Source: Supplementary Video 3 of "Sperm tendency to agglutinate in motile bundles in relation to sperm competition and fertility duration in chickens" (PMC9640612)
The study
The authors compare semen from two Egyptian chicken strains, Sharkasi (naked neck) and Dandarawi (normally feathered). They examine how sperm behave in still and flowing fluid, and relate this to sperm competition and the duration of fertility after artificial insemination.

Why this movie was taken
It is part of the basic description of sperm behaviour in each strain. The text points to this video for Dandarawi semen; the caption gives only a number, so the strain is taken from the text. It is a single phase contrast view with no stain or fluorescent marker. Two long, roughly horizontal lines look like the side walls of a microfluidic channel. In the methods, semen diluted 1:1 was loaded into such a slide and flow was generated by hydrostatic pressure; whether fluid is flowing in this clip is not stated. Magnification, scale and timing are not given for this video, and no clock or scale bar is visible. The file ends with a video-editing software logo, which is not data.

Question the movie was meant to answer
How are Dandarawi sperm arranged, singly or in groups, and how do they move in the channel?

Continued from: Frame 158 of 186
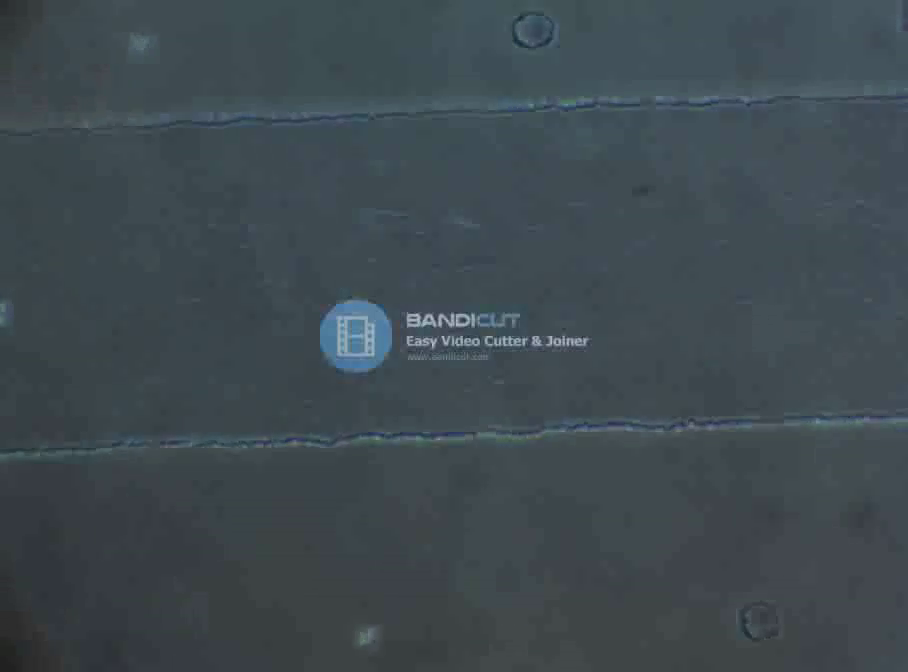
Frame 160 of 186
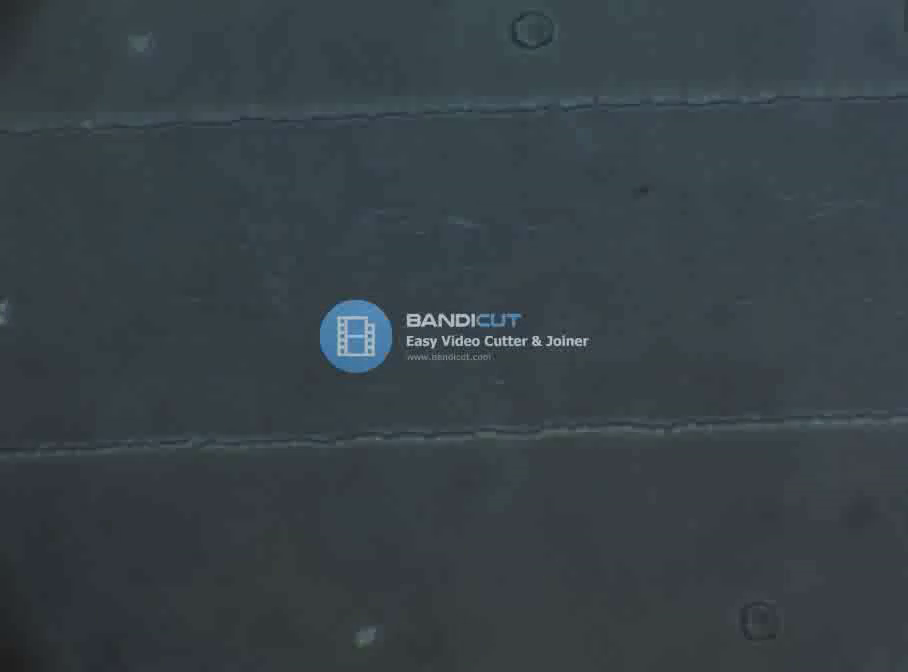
The Dandarawi sperm do nothing new here, because this is still the same frozen picture beneath the closing logo. The pieces of the oblique mid-channel strand keep their positions and angle, while several short threads below them almost vanish. A few faint threads beyond the fixed dark particle, on the upper-wall side of the channel, instead become slightly clearer at the places they already occupied, and the particle itself sharpens too. That mixed gain and loss comes from the picture being re-compressed as it fades. It strengthens the earlier view that threads disappearing in this closing section are not sperm leaving, detaching or dying.

The interval adds nothing about flagellar beating, adhesion or grouping, so the reading from the live part stands: flow carried mostly single sperm and some probably joined strands, and active swimming remains unproven.

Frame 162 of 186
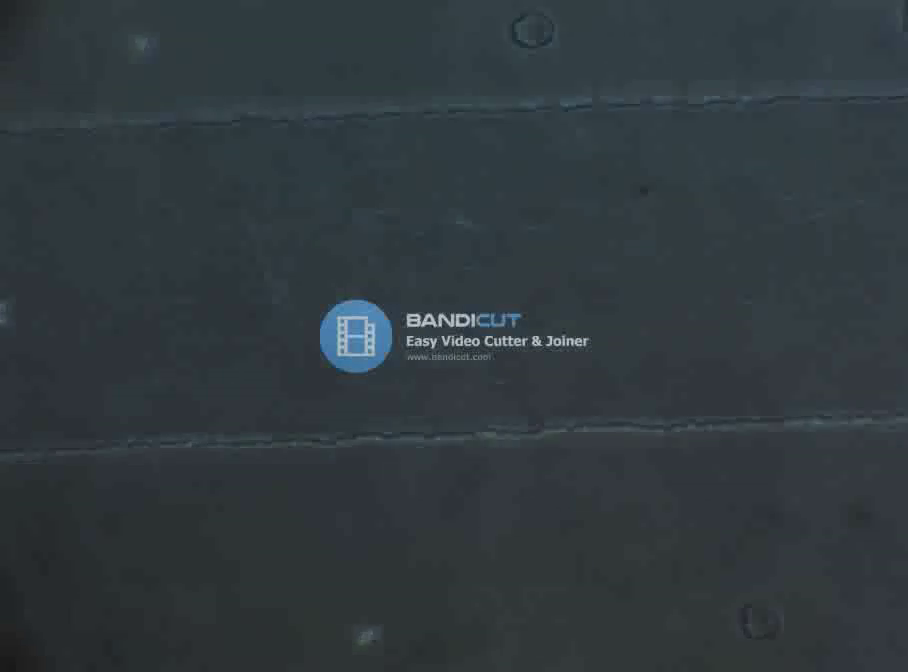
The Dandarawi sperm do not visibly change over this interval, because the same frozen picture keeps dimming beneath the closing logo. The pieces of the oblique mid-channel strand stay at the same place and angle while growing fainter, and the threads beyond the fixed dark particle, which had briefly sharpened, sink back toward the background without shifting. The walls and the fixed particles outside the channel also lose contrast or change slightly in outline where they stand, so fading and re-compression explain the loss, and no sperm can be said to have drifted off, detached or died.

Nothing here bears on flagellar beating, adhesion or grouping. The reading from the live part stands: flow carried mostly single sperm and some probably joined strands past a few tethered ones, and active swimming remains unproven.

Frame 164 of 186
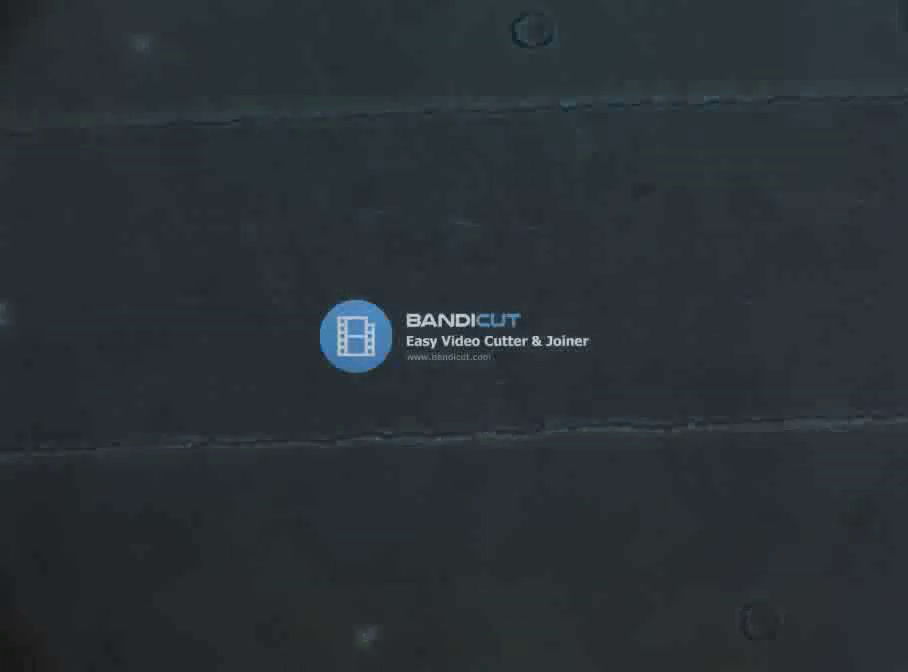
The Dandarawi sperm show no change over this interval, because the same frozen picture is still fading beneath the closing logo. The last traces of the oblique mid-channel strand stay at the same place and angle as they dim, and the faint threads beyond the fixed dark particle are now almost lost. That particle blurs where it stands and the walls lose contrast with it, so the loss comes from fading and re-compression, not from sperm drifting away, detaching or dying.

Nothing here tests flagellar beating, adhesion or grouping. The reading from the live part stands: flow carried mostly single sperm and some probably joined strands past a few tethered ones, and active swimming remains unproven.

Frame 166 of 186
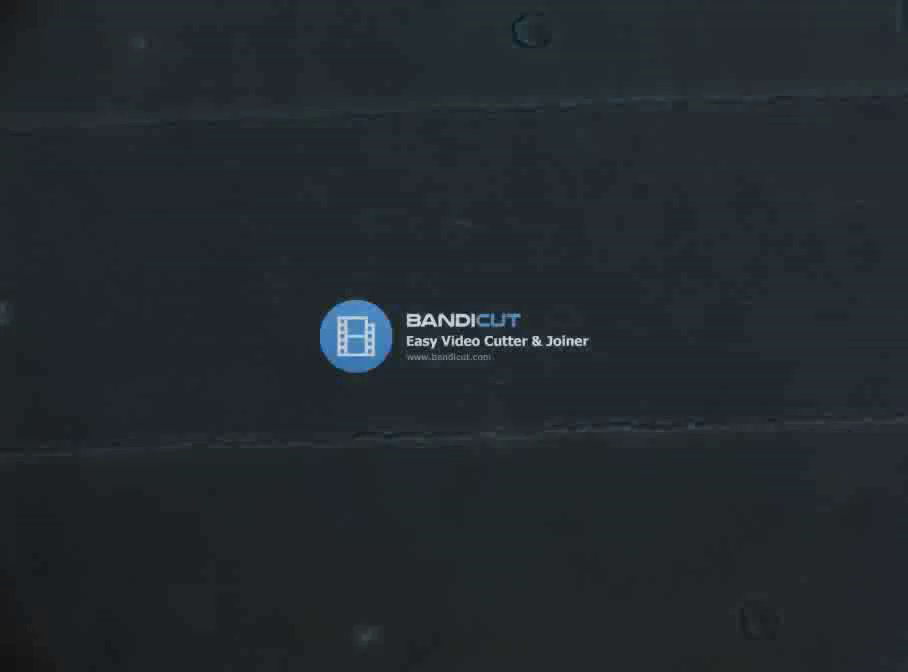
The Dandarawi sperm show no behaviour over this interval, because the same frozen picture keeps fading beneath the closing logo. Only a faint trace of the oblique mid-channel strand remains, still at its old place, and the other threads can hardly be told from the background. The fixed dark particle is almost lost and the channel walls break into fainter segments where they stand, so the sperm disappear through fading and re-compression, not by drifting off, detaching or dying.

Nothing here tests flagellar beating, adhesion or grouping. The reading from the live part stands: flow carried mostly single sperm and some probably joined strands past a few tethered ones, and active swimming remains unproven.

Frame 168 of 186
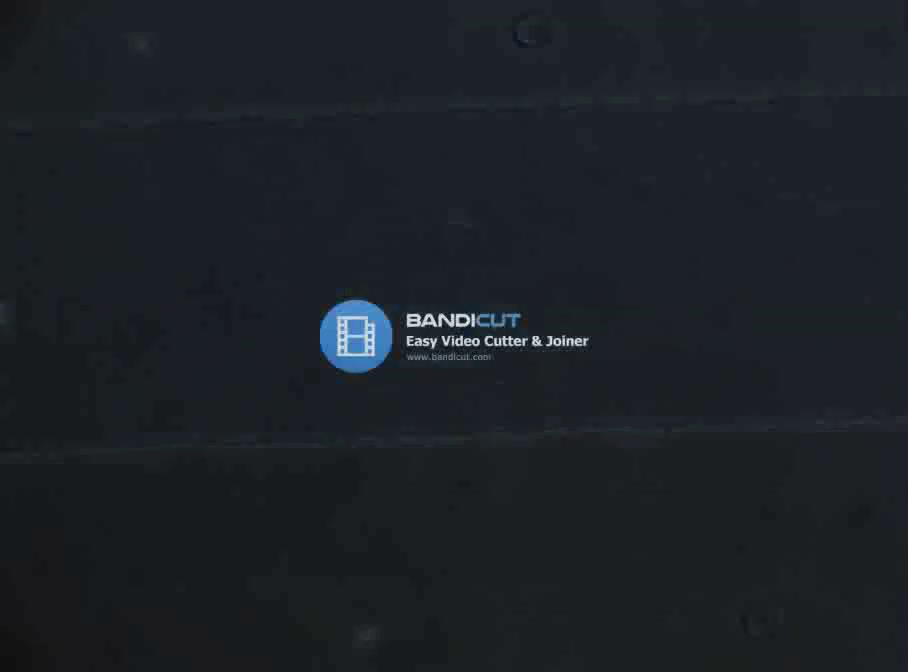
The Dandarawi sperm show no behaviour over this interval, because the frozen picture under the closing logo has now faded almost to nothing. A barely visible trace stays where the oblique mid-channel strand lay, and no other sperm can be told reliably from the background. The channel walls and the fixed particles outside them dim in place at the same time, so the loss is the fade and re-compression, not sperm drifting away, detaching or dying.

Nothing here tests flagellar beating, adhesion or grouping. The reading from the live part stands: flow carried mostly single sperm and some probably joined strands past a few tethered ones, and active swimming remains unproven.

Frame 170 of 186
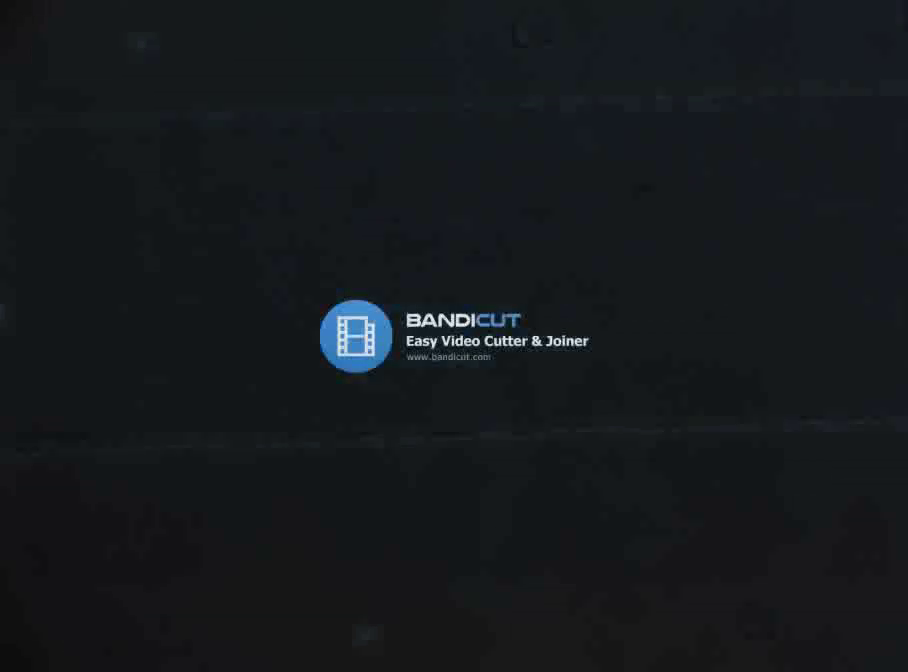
The Dandarawi sperm can no longer be observed, because the frozen picture beneath the closing logo has faded until no thread stands out reliably from the background. Even the last trace of the oblique mid-channel strand is gone, and the small dark patches that come and go within the channel do not keep a threadlike shape, so they are compression and not cells. The channel walls persist only as broken segments in their old places, dimming along with everything else, so the sperm's disappearance is the fade and not drift, detachment or death.

Nothing here tests flagellar beating, adhesion or grouping. The reading from the live part stands: flow carried mostly single sperm and some probably joined strands past a few tethered ones, and active swimming remains unproven.

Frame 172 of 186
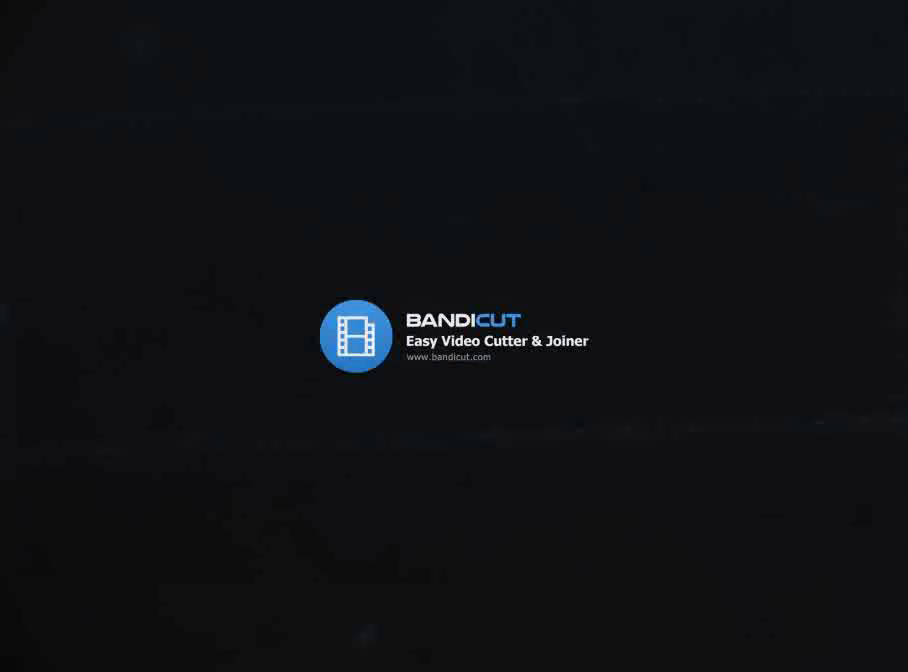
The Dandarawi sperm remain unobservable, because the frozen picture beneath the closing logo has now faded almost to black. No thread can be made out between the walls, and the walls themselves survive only as faint traces in their old places, the lower one slightly clearer than the upper. The sperm and the channel that held them have therefore gone dark together, which is the fade and says nothing about sperm drifting away, detaching or dying.

Nothing here tests flagellar beating, adhesion or grouping. The reading from the live part stands: flow carried mostly single sperm and some probably joined strands past a few tethered ones, and active swimming remains unproven.

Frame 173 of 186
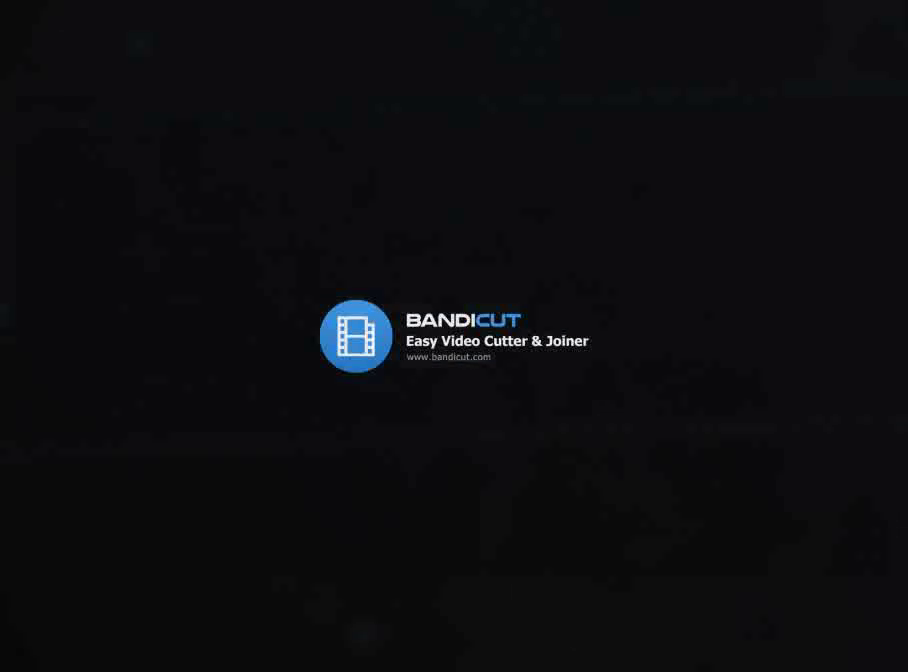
The Dandarawi sperm remain unobservable, because the frozen picture beneath the closing logo has darkened almost completely. No thread can be made out anywhere in the channel. The upper wall is now nearly lost, and the lower one survives only as a fainter trace in its old place. Sperm and walls are lost together to the fade, so the darkness says nothing about sperm drifting away, detaching or dying.

Nothing here tests flagellar beating, adhesion or grouping. The reading from the live part stands: flow carried mostly single sperm and some probably joined strands past a few tethered ones, and active swimming remains unproven.

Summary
Rooster sperm are threadlike cells whose flagella normally drive swimming, but in this clip fluid flow appears to do most of the transport. From the first frames, Dandarawi sperm lie mostly separate and parallel to the channel, and free ones move the same way by about a twentieth of the channel width per frame. Two small tangles mid-channel hold their sites, so some sperm are probably anchored to the surface or to sticky material.

Between frames 10 and 23, a strand linking the tangles lets go upstream, and a strand emerges beyond the downstream tangle; by frame 45 it has travelled off as one unit. From frames 63 to 133, further strands are slowed, hooked or bowed at the tangles and then drawn past. From about frame 111, a flared bundle snags at a fixed ring-shaped body, brakes and breaks up, and one piece drifts across the channel. Anchoring is therefore persistent, but capture of passing strands is brief. From frame 137 the picture is frozen, then fades beneath the closing logo, providing no further evidence about sperm.

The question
The movie answers the question partly. Dandarawi sperm appear mostly as single, axis-aligned threads, accompanied by long strands and a few tethered tangles (frames 1, 23 and 111). Strands that travel as units, with forked or fanned ends (frames 31–37 and 68–76), and a bundle that breaks into pieces (frames 115–133) suggest loosely joined groups, although head-only contrast, overlap and defocus make cell counts uncertain.

Free sperm and strands move the same way along the channel, and none is seen to advance upstream, which favours flow as the main carrier (frames 1–135). Slower groups are mostly those near a fixed object or possibly close to the slide surface. Active swimming remains unproven because no regular flagellar beat is resolved. Without scale or timing, true speed cannot be judged, and this clip alone cannot show a strain difference. In related work on Sharkasi, bundles swam against the flow and stuck to stationary objects when it was faster (PMC9338266).

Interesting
1. Anchored sperm briefly hold passing strands, then lose them (frames 1–23 and 63–133). Adhesion could build temporary groups in flow. I am confident that the tangles persist and that strands slow there, but less so about what binds them. Vary flow and surface coating, label mucus and DNA, and measure capture and release times.

2. The flared bundle snags, brakes and breaks up, and one piece then moves sideways across the flow (frames 111–135). Weakly joined sperm that shear can separate would explain the breakup; a taut link or active swimming could explain the crossing. Confidence is moderate for the snag and low for the cause of the crossing. Label heads and flagella, then image at high speed and several depths under controlled shear.

3. One tethered thread stands across the flow and leans slightly upstream of its foot (frames 129–135), when drag should swing a slack filament downstream. A second attachment, slow fluid near the surface or active flagellar bending could hold it there. Confidence in the cause is low. Compare live with immobilised sperm, with tracer beads mapping local flow.

